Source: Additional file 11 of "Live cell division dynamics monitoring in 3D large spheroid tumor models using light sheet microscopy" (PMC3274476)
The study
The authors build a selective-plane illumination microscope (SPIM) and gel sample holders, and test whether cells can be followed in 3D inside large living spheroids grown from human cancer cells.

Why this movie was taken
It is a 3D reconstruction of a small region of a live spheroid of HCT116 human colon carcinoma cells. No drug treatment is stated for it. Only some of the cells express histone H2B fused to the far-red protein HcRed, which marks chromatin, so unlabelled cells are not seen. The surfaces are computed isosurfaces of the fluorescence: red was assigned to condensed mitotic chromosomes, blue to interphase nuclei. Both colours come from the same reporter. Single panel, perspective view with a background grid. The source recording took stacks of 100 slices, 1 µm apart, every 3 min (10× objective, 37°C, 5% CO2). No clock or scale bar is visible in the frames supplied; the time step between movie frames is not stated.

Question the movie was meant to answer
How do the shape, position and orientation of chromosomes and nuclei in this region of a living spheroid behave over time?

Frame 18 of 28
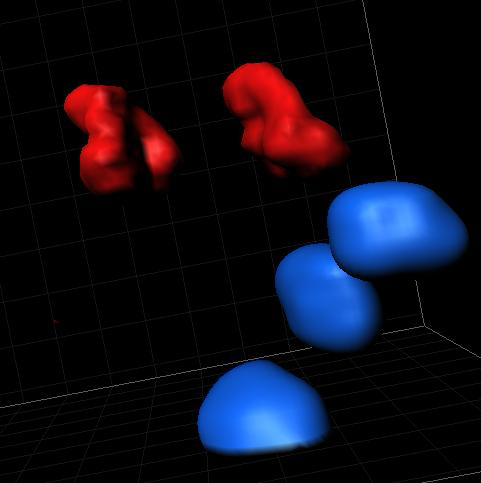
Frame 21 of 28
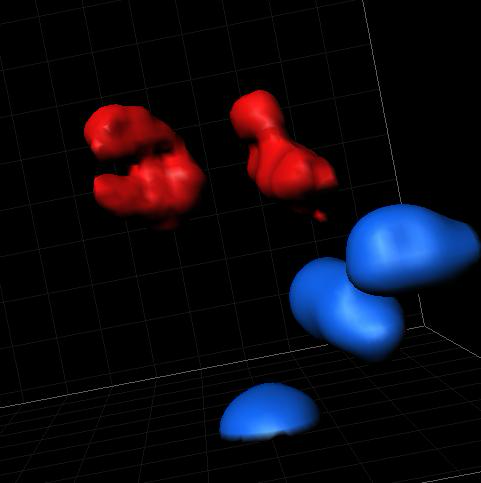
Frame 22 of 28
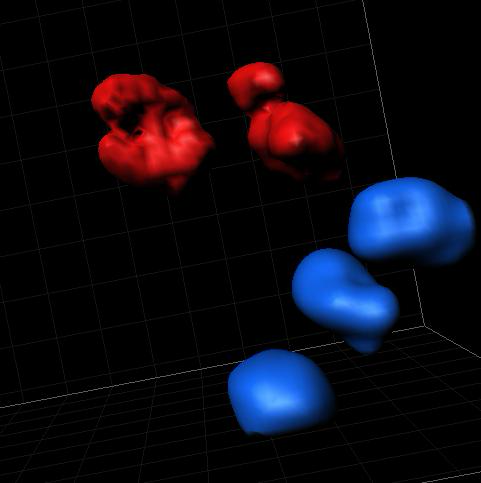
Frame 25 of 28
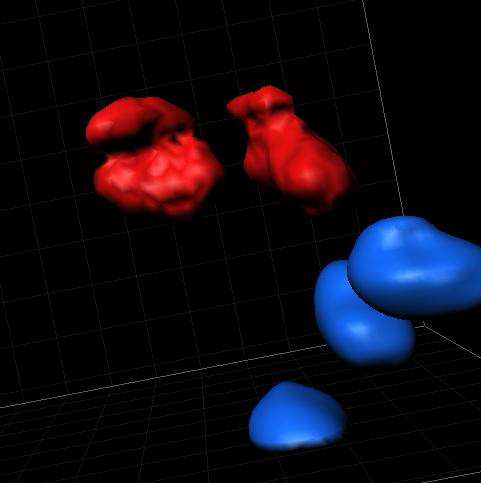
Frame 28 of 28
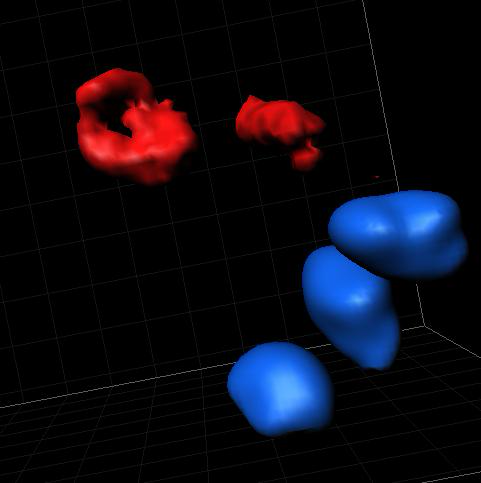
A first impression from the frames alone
One daughter keeps a ring or C shape for about ten frames, raising the possibility of a toroidal nucleus. Frames: this set shows two limbs around a gap (18), a ring (19), a C (20-21), a nearly closed ring (22), separated arcs (23), an open ring (24), a grooved mass (25), and C or ring forms again (26-28). The gap recurs in about the same place despite drift. Established: late-anaphase chromosomes can curve around the spindle pole, usually briefly before the daughter nucleus rounds up; doughnut-shaped nuclei have been described after faulty mitotic exit. Inference: the hole may be a real low-chromatin core, such as a retained polar indentation, a large nucleolus, or a toroidal nucleus. It may instead be only the dim centre of a decondensed nucleus, as the single body in the companion raw projection suggests. The sister never shows an equally clear hole.

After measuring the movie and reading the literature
Ring-shaped daughter nucleus probably exaggerated by rendering threshold
One new nucleus looks like a ring or letter C in the computed 3D surface, but in the authors' own projected images of the same cell it is an oval with an unusually dim band or centre, so the ring is most likely a dim area turned into a hole by the brightness cut-off, although a real hole cannot be ruled out without the raw slices.

After separation a daughter chromatin mass normally swells and rounds into an early G1 nucleus. Here one daughter of one division is rendered as a ring or C from frame 17 to 28, about 24-57 min after separation by the clock in Fig. 3C. The outline is truly in the surface: enclosed dark areas exceed 1,100 px in frames 27-28, and the body falls in two in frames 18 and 23.

Is chromatin really missing? The decisive raw slices are not published. The next best evidence is the authors' projections. Additional file 10, turned 180°, matches the movie nucleus for nucleus and identifies the daughter. It is an oval with a dim centre. At a cut-off of 0.3-0.4 of peak it is solid in all 12 frames; at 0.8 it breaks up. A high cut-off reproduces the C, the arcs and the sister's loose lobe, which detaches in the movie in frames 22-24. One cut-off acting on both daughters is the simplest account of the ring.

That does not settle what the dim area is. In Additional file 9 it is a band along image rows whose depth rises from 0.06 to 0.41 and returns to 0.08, with almost nothing in the other direction; row-wise dips outnumber column-wise ones 146 to 29 across the field. The authors report stripes in their images and removed them before reconstruction. A residual stripe is plausible. Two controls speak against certainty. Visibly ring-shaped mitotic figures in the same projection have centres as bright, relative to peak, as this daughter's, so projection cannot exclude a hole. And this daughter is dimmer at its centre than every measured neighbour in 9 of 11 frames, so striping alone would have to strike it unusually hard. A nucleolus or polar dent is a fair alternative; the other division also has a dim centre in both frames measured, though it is overlapped.

Against a lasting toroid: the raw dip is weak in frames 17-20 and again in 28-29, although the render shows a gap at both ends. In the paclitaxel reconstruction a body coloured as interphase is also rendered as a torn ring, unmatched to raw data.

The paper does not mention the ring. Doughnut telophases after TPX2 overexpression and toroidal nuclei in cancer lines are known. I put threshold exaggeration of a continuous nucleus at about 75%, a real gap at about 20%, and a lasting toroid at about 6%. The rendered shape is confirmed; the toroidal reading is not supported, but not excluded.

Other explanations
Chromatin-poor core or dent in a continuous nucleus: about 35%, counted inside the leading 75%. For: the daughter is dimmer at its centre than all neighbours in 9 of 11 frames, and the other division also has a dim centre in both measured frames. Against: dip is a row-wise band and changes fast.

Real through-gap: about 20%. Either a C-shaped telophase mass that closes (about 14%) or a lasting toroidal nucleus (about 6%). For: recurring gap in the render; centre ratios overlap visible mitotic rings; doughnut telophases exist. Against: S9 dip is only 0.06-0.14 in frames 17-20, when the render already shows the gap, and 0.12 and 0.08 in frames 28-29; the sister loses a lobe at the same time. No envelope marker and no follow-up.

Movement or duplicated frames: under 5%. S10 frames 18 and 19 are identical and drift is large, but the main movie's red shape changes in every frame.

Bleaching against a fixed cut-off: not sufficient. Displayed 95th percentile rose from 85 to 141; display scaling unknown.

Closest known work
PMC7072206 (opened at matching passages): TPX2 overexpression in RPE-1 gives doughnut-shaped chromatin around astral microtubules in about 10-20% of telophases, seen live, persisting into interphase. Same: doughnut outline after anaphase. Differs: induced cause, microtubule and lamin markers, counted cells.
PMC10822581 (opened at matching passages): toroidal nuclei with a void enclosing cytosolic components mark chromosomal instability and occur in 80% of screened cell lines. Differs: void is established there, not here.
PMC6141597 and PMC6168557 (search abstracts only): SPIM shadow and attenuation artefacts.
Left as new: at most one unproven example in an untreated live spheroid.

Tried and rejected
My first draft argued that the centre never reaches background in projection, so no hole exists; the positive control removed that argument. Its claim that general striping accounts for the dip was weakened by the comparison with neighbours. Row-profile correlations are edge-confounded and not used. Drift matching was moderate and lag-dependent (-0.57 in y at lag 0, -0.60 in x at lag 1; x at lag 0 only 0.02-0.19); the picture match carries the identification. A closed-hole scan in S10 found holes only in frames 26-27 but split the daughter in 23-25.

